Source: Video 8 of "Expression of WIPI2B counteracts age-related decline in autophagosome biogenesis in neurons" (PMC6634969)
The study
The authors culture dorsal root ganglion (DRG) neurons from mice of different ages, film autophagosome formation at axon tips by spinning-disk confocal microscopy, and test what the PI3P- and ATG16L1-binding protein WIPI2B does in it.

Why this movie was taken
It shows tagged wild-type WIPI2B, expressed ectopically, in the distal neurite of a live DRG neuron from an aged mouse (16-17 months in this study), about 2 days in culture. Four stacked panels, top to bottom: GFP-LC3B (green in merge; labels autophagosome membranes), mCherry-Atg5 (red; part of the machinery that attaches lipid to LC3), Halo-WIPI2B (blue), and the merge. The caption calls the red marker ATG13, but the frame label and the matching figure legend say Atg5. Arrowheads in the merge were added by the authors; their colour marks which signals overlap at a punctum. Retrograde is to the right. Imaged every 3 s; the printed clock appears to be min:s, 00:00 to 01:54. Scale bar 2 µm.

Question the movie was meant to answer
Where is WIPI2B in the axon tip over time, and how does its signal relate to those of Atg5 and LC3B at individual puncta?

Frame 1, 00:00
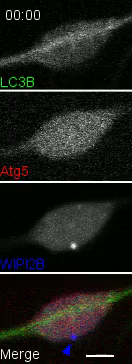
In this distal swelling of an aged DRG neurite, one site has already concentrated WIPI2B, while Atg5 and LC3B have not detectably gathered there. From other work, axons build autophagosomes mainly at their distal ends: a lipid kinase makes PI3P on ER-associated membrane, WIPI2B binds it and recruits ATG16L1 with ATG5-ATG12, and that complex attaches LC3 to lipid in the growing phagophore. LC3-positive membrane then expands, closes around cargo and is carried toward the soma for degradation.

The neuron holds most of its tagged WIPI2B and Atg5 as a diffuse cytosolic pool filling the swelling, with one compact WIPI2B punctum near its margin; the authors' arrowhead marks this as WIPI2B alone. LC3B is also diffuse, with no ring or punctum, but it is enriched along a strand running through the swelling into the neurite on both sides. That strand is probably soluble LC3B associated with the microtubule bundle, since LC3 is known to bind microtubules, rather than autophagosome membrane.

The punctum could be an early PI3P-rich site awaiting Atg5, a stalled site, or an aggregate of the ectopic protein. Whether Atg5 and then LC3B arrive there will help separate these, although weak Atg5 recruitment could be hidden in its noisy signal.

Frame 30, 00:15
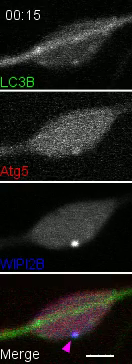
The WIPI2B site is now gathering Atg5, which favours a working assembly site over a stalled one or an inert aggregate. A weak Atg5 excess stands above the cytosolic pool there from 00:03, one frame after none could be detected, and stays at about that level through 00:15; the authors' arrowhead scores it with WIPI2B from 00:09. Recruitment therefore starts quickly but remains low. The WIPI2B punctum stays near the margin of the swelling and becomes brighter and slightly broader. Probably PI3P there is holding more WIPI2B, which brings in ATG5-ATG12 through ATG16L1; neither PI3P nor ATG16L1 is labelled.

A faint LC3B spot appears at the same place by 00:12-00:15, perhaps the first lipidated LC3B on a phagophore. It is weak, and the authors do not yet score it, so it needs to persist and grow.

A separate LC3B spot appears on the strand at the distal end of the swelling, without matching WIPI2B or Atg5. It could be an already formed autophagosome entering, or a local thickening of the strand.

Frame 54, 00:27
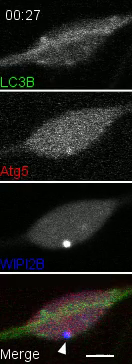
The assembly site is still accumulating WIPI2B and Atg5, but whether LC3 lipidation has started remains uncertain. The WIPI2B punctum becomes brighter, larger and rounder through 00:27. Atg5 steps up to roughly twice its earlier level at 00:18-00:21, then weakens against the noisy pool by 00:27. From 00:21 the authors' arrowhead presumably scores all three markers, yet LC3B is only a faint, fluctuating spot that dips at 00:21-00:24 and forms no ring. Probably ATG5-ATG12, brought by WIPI2B through ATG16L1, is beginning to attach LC3B to a still small phagophore, but the LC3B signal is too weak to show membrane growth.

From 00:21 the site starts to travel distally along the margin, about 0.5 µm by 00:27, while the ends of the swelling stay in place. The site is therefore moving within the axon rather than being carried with the swelling.

The distal LC3B spot persists but moves from the strand to its edge, making a discrete membrane structure more likely than a local thickening. A second, very faint WIPI2B patch appears from 00:21 in the proximal half of the swelling; it may be another early site, but needs to strengthen.

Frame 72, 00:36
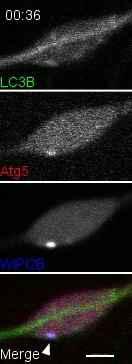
The assembly site now holds a clear Atg5 cluster together with WIPI2B, so the weakening noted at 00:27 was not lasting release of the lipidation machinery. Atg5 brightens from 00:30, and by 00:36 LC3B forms a small, elongated patch there too. This strengthens the case for LC3B lipidation on a phagophore, though no ring is seen.

The site also travels a further 1.1 µm distally along the margin, at about 0.12 µm/s, while the ends of the swelling barely shift. It is moving within the axon, opposite to the soma-directed transport expected of a finished autophagosome. Its ER-associated platform may be moving, or a motor may be pulling it. At 00:33 Atg5 and LC3B lie about 0.4 µm proximal to WIPI2B, then realign by 00:36. That gap matches the distance the site covers between frames, so sequential imaging of the markers on a moving site explains it at least as well as separate membrane domains.

The faint second WIPI2B patch fades, giving no support for another productive site. The distal LC3B spot peaks at 00:30, then becomes fainter, but a spot on its path lies farther proximal and closer to the opposite margin by 00:36. If it is the same spot, an LC3B-positive structure is advancing toward the soma as the assembly site moves away from it.

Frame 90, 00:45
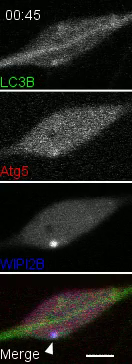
The assembly site keeps its WIPI2B but may be losing Atg5. At 00:39 the two form compact, coincident puncta; Atg5 then weakens, and by 00:45 only a loose patch stands above its cytosolic pool, while the WIPI2B punctum stays distinct, though somewhat dimmer. Atg5 may be starting to leave, but it weakened and recovered here before, and a slight focus change, suggested by the dimmer LC3B strand, could contribute.

LC3B at the site fades at 00:39, returns as a small elongated patch at 00:42 and is a compact spot by 00:45, its strongest so far. Lipidated membrane therefore probably persists and may be gaining LC3B, without clear expansion into a ring. The site's distal run has ended; it drifts back only slightly, so the earlier movement was not sustained transport.

The LC3B spot that entered at the distal end has probably crossed the strand: a spot continues along its path and reaches the opposite margin by 00:42, about 2 µm from the entry point, without matching WIPI2B or Atg5. This fits an older autophagosome that has already shed its early machinery, although the spot is too faint at 00:36-00:39 for certain identity. At 00:45 both cytosolic pools show a small gap at one place near the strand, probably an organelle excluding them.

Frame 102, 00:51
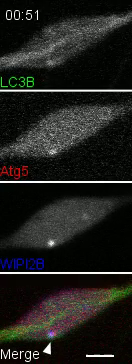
The assembly site has regained Atg5, so the loss suspected at 00:45 was not a lasting release: Atg5 forms a distinct cluster on WIPI2B at 00:48 and is still compact at 00:51. WIPI2B stays concentrated but its punctum is dimmer than at 00:45. That could mean PI3P-bound WIPI2B is beginning to decline while ATG5-ATG12 still works, though a focus change, suggested by the blurrier LC3B strand, would also dim it.

LC3B persists at the site as a small patch, still without a ring. It lies about 0.2 µm proximal to WIPI2B at 00:48 and coincides with it again by 00:51. This could reflect a small lipidated phagophore beside its WIPI2B platform, but the gap equals the site's own shift between frames, so imaging the markers one after another could produce it. The site barely moves relative to the swelling, which is itself lengthening distally, so it is probably held locally.

A faint WIPI2B patch reappears in the proximal half at 00:51, without clear Atg5 or LC3B; it may be the earlier patch returning, or a new brief WIPI2B gathering. The LC3B spot at the opposite margin is sharp at 00:48, then fades without moving farther toward the soma, and the organelle-like gap is gone.

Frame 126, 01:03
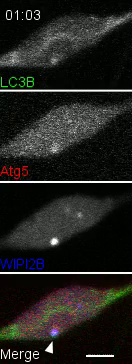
The assembly site is still recruiting, and its LC3B is now rising. LC3B there stands clearly above the rest of the margin from 00:57, about half again as strong as at 00:51-00:54, changing from a small, often elongated patch to a compact spot by 01:03. Sustained ATG5-ATG12 activity has therefore probably loaded more LC3B onto the phagophore, although no ring shows that the membrane has expanded.

WIPI2B brightens from 00:54 and by 01:03 forms its strongest, roundest punctum of this stretch, so the dimming at 00:51 was not the start of its release. Atg5 stays with it, compact at 01:00 and broader but looser by 01:03. Probably PI3P is still being made or exposed there and holding more WIPI2B, although a return toward focus could add to the brightening.

The LC3B strand now arches over a dim area beside the site, but this arch is continuous with the strand and wider than a typical autophagosome, so it is more likely a bent microtubule bundle than a phagophore ring.

The proximal WIPI2B patch sharpens at 00:54, fades, then returns at 01:03 with a fainter neighbour, still without clear Atg5 or LC3B; these may be early or transient PI3P sites. At the distal end, LC3B brightens locally at 01:03, possibly an incoming autophagosome.

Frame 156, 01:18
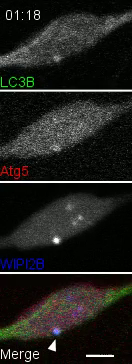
The assembly site remains engaged: WIPI2B stays strongly concentrated, Atg5 stays with it through 01:15, and LC3B holds the higher level it reached by 01:03, peaking slightly at 01:12-01:15, without a ring. Atg5 is weaker and looser by 01:18, but similar dips have recovered before, so release cannot be inferred. Probably lipidation continues while membrane growth is slow, or the phagophore is too small to resolve.

WIPI2B is also gathering at other places in the proximal half. Two weak patches fluctuate but recur at roughly the same positions, and by 01:18 the inner one has a close neighbour nearer the margin. Their recurrence favours local PI3P-rich membranes over noise. The inner patch shows a faint Atg5 excess from 01:12, close to the noise, but none gains LC3B. Conversely, an Atg5 spot near the opposite margin peaks at 01:15 and nearly vanishes by 01:18, without matching WIPI2B; this may be a brief cluster or noise.

The LC3B arch has dispersed, further weakening a phagophore interpretation. The distal LC3B brightening lasts until 01:15, then merges into the strand as the distal end of the swelling narrows, so an incoming autophagosome remains unproven.

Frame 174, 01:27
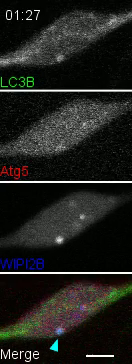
The main assembly site is probably beginning to shed its early machinery while keeping LC3B, as expected when lipidation factors leave a membrane that retains lipidated LC3B. Atg5 is still compact at 01:21, then falls to a weak patch by 01:24 and stays loose at 01:27. WIPI2B remains concentrated but is also clearly dimmer than at 01:18, so the two are declining together rather than Atg5 alone. LC3B becomes a clearer spot, strongest around 01:24, when the authors' arrowhead changes, presumably to score LC3B with WIPI2B only. Weak Atg5 is still detectable there, earlier dips recovered, and no LC3B ring is seen, so disassembly is at most partial.

In the proximal half the inner WIPI2B patch now clearly recruits Atg5: WIPI2B sharpens there by 01:24 as an Atg5 punctum appears on it, weakening by 01:27. This confirms the faint Atg5 suspected there by 01:18, and shows that Atg5 clusters were still detectable as the main site weakened. Without clear LC3B, this second site may be early or abortive. Its neighbouring WIPI2B patches fade, so they have not matured visibly.

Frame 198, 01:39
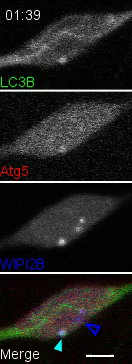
The main assembly site keeps its LC3B but holds less WIPI2B, and its release of Atg5 is not clean. Atg5 forms a distinct spot there again at 01:30, weakens at 01:33 and remains a weak patch through 01:39, so the release suggested at 01:27 was at most partial. The authors still score LC3B with WIPI2B only. LC3B remains a compact spot without a ring, so lipidated membrane probably persists without visible expansion. The main WIPI2B punctum drops markedly at 01:30, while the second site is at its brightest, so this fall is probably local loss rather than focus; all sites brighten together between 01:33 and 01:39, where focus may contribute.

The second site's Atg5 recruitment is brief: its punctum is strong at 01:33-01:36 and barely distinguishable by 01:39, while WIPI2B remains. A neighbouring WIPI2B patch nearer the margin, earlier described as fading, strengthens steadily from 01:30 into a punctum by 01:39, and a new open arrowhead beside this pair presumably marks WIPI2B alone. Neither gains a clear LC3B spot; the nearby LC3B filament looks like part of the strand. WIPI2B recruitment is therefore not sufficient here for visible LC3B accumulation, at least so far.

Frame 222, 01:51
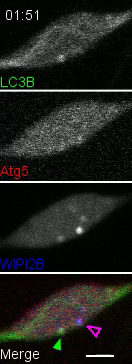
The main site is now shedding WIPI2B and its last Atg5 while LC3B stays, so the early machinery appears to leave the lipidated membrane behind. WIPI2B is still strong at 01:42, broadens by 01:45 and drops sharply by 01:48. A weak Atg5 patch remains through 01:45 and is lost at 01:48 with that drop, so the two leave at about the same time. The authors' arrowhead becomes LC3B-only at 01:51, though weak WIPI2B remains. LC3B stays sharp and a neighbouring WIPI2B site brightens, making bleaching or focus loss alone unlikely. Probably PI3P is being removed or WIPI2B's affinity is falling: in axons, synaptojanin activity allows WIPI2 to leave nascent phagophores (PMC10778363), and ULK1 phosphorylation weakens WIPI2b's membrane binding in other cells (PMC11387628). With no LC3B ring or departure, a completed autophagosome is not shown.

Within the proximal pair, the site nearer the margin strengthens as the inner one fades, after a last Atg5 spot on the inner one at 01:42. WIPI2B jumps at the marginal site by 01:45 and Atg5 forms a punctum by 01:48, weaker at 01:51, repeating the WIPI2B-before-Atg5 order without clear LC3B. Whether WIPI2B passes between sites or simply exchanges with the cytosolic pool cannot be told.

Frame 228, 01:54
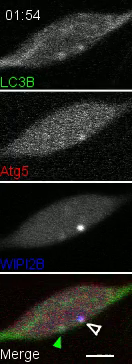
The marginal site of the proximal pair now appears to reach the LC3-lipidation stage: LC3B forms a distinct spot there at 01:54 together with a bright WIPI2B punctum and a compact Atg5 spot, and the authors' open arrowhead now presumably scores all three. This site has thus repeated the WIPI2B, Atg5, LC3B order in the same swelling, with LC3B following clear Atg5 by about 6 s, so its earlier lack of LC3B probably reflected an early stage rather than a failed one. Its LC3B spot is seen in only this last frame, so its persistence and growth are unknown.

The inner site of the pair took another course: after a brief Atg5 phase it never gained clear LC3B, and its WIPI2B now vanishes. That looks like an aborted attempt, unless its WIPI2B passed to its neighbour or it left focus.

The main site loses nearly all its remaining WIPI2B while keeping LC3B, now dimmer and more diffuse, which supports machinery release from a lipidated membrane. WIPI2B therefore marks this site only transiently. Neither LC3B-positive site is seen to form a ring or leave toward the soma, so completed autophagosomes remain unproven.

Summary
This aged DRG neurite assembles autophagy machinery at discrete sites while most WIPI2B and Atg5 stay in a diffuse cytosolic pool. From other work, WIPI2B binds PI3P and recruits ATG16L1 with ATG5-ATG12, which attaches LC3 to the growing phagophore (PMC4104028).

At the main site, WIPI2B is already concentrated at 00:00. Weak Atg5 appears by 00:03 and strengthens at 00:18. A faint LC3B spot appears from 00:12, becomes clear by about 00:45-00:57 and keeps rising to 01:12-01:24, then holds. Atg5 and WIPI2B decline together from about 01:18-01:24; both drop sharply at 01:48, leaving LC3B. The machinery therefore probably leaves a lipidated membrane behind.

Proximally, weak WIPI2B patches come and go. An inner site recruits Atg5 briefly (mainly 01:24-01:42) and then loses WIPI2B without LC3B. A marginal neighbour, first seen at 01:18, strengthens from 01:30, jumps at 01:45, and gains Atg5 by 01:48 and LC3B at 01:54. No LC3B ring or soma-directed departure of a site is seen. A separate LC3B spot without clear WIPI2B or Atg5 probably moves about 2 µm proximally within the swelling (00:18-00:42).

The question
The movie answers partly. WIPI2B is both cytosolic and concentrated at a few puncta. At the main site it precedes Atg5 and LC3B (00:00), overlaps them (00:36, 01:03), declines alongside Atg5 (01:24-01:45), then leaves LC3B behind (01:48-01:54). The marginal site repeats the arrival order, with all three together at 01:54; the inner site shows that WIPI2B with brief Atg5 need not lead to visible LC3B.

WIPI2B's arrival at the main site precedes filming, its signal is clipped there until about 01:21, which hides part of its decline, Atg5 is noisy, and the marginal site's LC3B appears in one frame only. Order does not prove that WIPI2B causes recruitment, and one neurite expressing ectopic WIPI2B, without a control, cannot show what ageing changes. Nor can it show whether autophagosomes finish: in the same study's productive events (Videos 3 and 6), LC3B structures enlarge over minutes, mostly after Atg5 fades, so the lack of a ring in under 2 min is not failure.

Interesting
1. Atg5 repeatedly weakens and recovers at the main site (dips at 00:27, 00:45, 00:54) while WIPI2B stays concentrated. ATG5-ATG12 may exchange faster than its platform. Confidence is low to moderate, given noise and focus changes. Photobleaching each protein at the site, with faster volumetric imaging, would test this.

2. The marginal site strengthens as its inner neighbour fades and, from 01:45, as the main site loses WIPI2B. Sites may compete for a limiting factor such as the PI3P kinase; WIPI2B itself seems less likely to limit, since its cytosolic pool remains. Confidence is low, from one coincidence. Correlating many sites, or locally ablating one while imaging a PI3P probe, would test it.

3. The main site moves about 1.6 µm distally between 00:21 and 00:36, then stops; its later slow return largely follows the swelling. Over much the same time an LC3B spot probably moves proximally near the opposite margin. The site may ride on moving ER, be pulled briefly by a motor, or be carried by internal flow, although a faint proximal WIPI2B patch stays in place (00:21-00:30). Confidence is high for movement of the site, moderate for the LC3B spot, low for cause. Imaging with an ER marker, and acutely depolymerising microtubules, could separate these.

